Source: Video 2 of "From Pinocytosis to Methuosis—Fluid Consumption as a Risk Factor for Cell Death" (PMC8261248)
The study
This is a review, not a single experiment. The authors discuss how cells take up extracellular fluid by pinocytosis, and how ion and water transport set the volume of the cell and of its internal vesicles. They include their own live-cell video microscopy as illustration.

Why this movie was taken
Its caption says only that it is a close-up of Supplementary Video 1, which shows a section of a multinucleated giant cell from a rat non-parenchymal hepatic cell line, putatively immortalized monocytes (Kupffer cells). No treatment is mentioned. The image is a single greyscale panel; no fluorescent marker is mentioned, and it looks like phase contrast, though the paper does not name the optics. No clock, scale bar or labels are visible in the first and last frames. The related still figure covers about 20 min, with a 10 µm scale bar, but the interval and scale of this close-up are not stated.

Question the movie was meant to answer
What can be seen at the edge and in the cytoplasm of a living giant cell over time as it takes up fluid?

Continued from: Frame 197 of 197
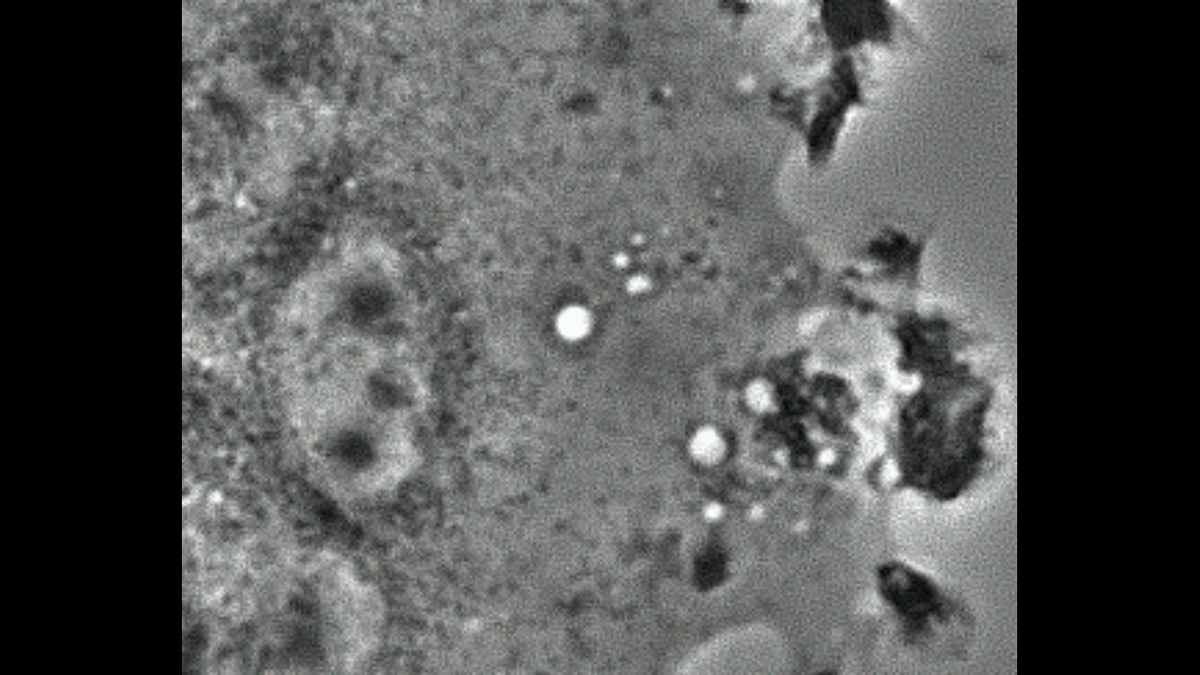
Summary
The interval is unstated, so I give times as frames; the file holds only 44 distinct images, each repeated for about 4–5 frames. This giant cell takes up medium by macropinocytosis. In other macrophages, actin raises membrane folds that seal around fluid, and the vesicles then move inward and shrink as ions and water leave. Here two neighbouring cells first pressed on the margin; one pulled back a process (1–6) and the other moved off by about 42. The margin ruffled throughout. A dorsal ruffle then rose well inside the margin (24–28) and collapsed, leaving bright round vacuoles (33); a second ruffle did the same by 51. These vacuoles lost their dense surrounds, moved toward the nucleus, shrank unevenly and faded by about 100. Another round ran from 100 to 126, and its vacuoles had faded by 151. Between 151 and 172 the cell advanced into an open bay, then partly withdrew (181–190). Several dorsal ruffles released vacuoles between 172 and 197, and two earlier vacuoles probably fused. Rounds of uptake and processing overlapped, with no lasting build-up of vacuoles visible in this field.

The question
Partly answered. At the edge, folds, knobs and veils continually form and collapse, and the large pale inlets there stayed open, some bounded by neighbouring cells; some dark lobes in frames 1–24 may be the neighbours' own. Small bright spots behind marginal folds (19–24, 91–118, 151–172) suggest that the edge also makes small macropinosomes. In the cytoplasm the answer is clearer: collapsing dorsal ruffles leave round vacuoles (28–33, 42–51, 100–126, 172–197) that travel inward and shrink (51–100, 126–151). Closure itself was never seen; it always fell between recorded images. Without a fluid tracer, the contents, the ion movements and any lysosomal delivery are inferred. The scale bar of the companion whole-cell movie puts the larger vacuoles at about 1.3 to 3 µm across, but without an interval no rates can be given.

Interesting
1. One dorsal ruffle can yield several macropinosomes, some before it fully collapses (100–126, 172–181). Parts of a fold may seal independently; lattice light-sheet imaging of other macrophages also found several macropinosomes from a single ruffle area (PMC8355319). Fairly confident; test with fast 3D imaging of an actin reporter, a PIP3 reporter and fluorescent dextran.

2. Neighbouring vacuoles shrink at different times and not by size, some losing roughly 70–80% of their volume if spherical (60–78, 105–118). Each may acquire ion channels on its own schedule; in mouse macrophages shrinkage needs two-pore channels for sodium and ASOR for chloride (PMC9203271). Moderately confident, since focus and tubulation contribute. Test by tracking dextran-filled vacuoles while replacing sodium or chloride, or blocking two-pore channels, and imaging membrane tubules.

3. Touching vacuoles can stay separate, yet a later pair gave way to one about a third wider (190–197), near the quarter expected when equal spheres merge. Fusing equal spheres at constant volume leaves about a fifth of the membrane in excess, perhaps removed as tubules. The fusion is probable; the tubules are a guess. Test by loading successive uptake rounds with two dextrans, watching for mixing, and imaging a membrane marker.

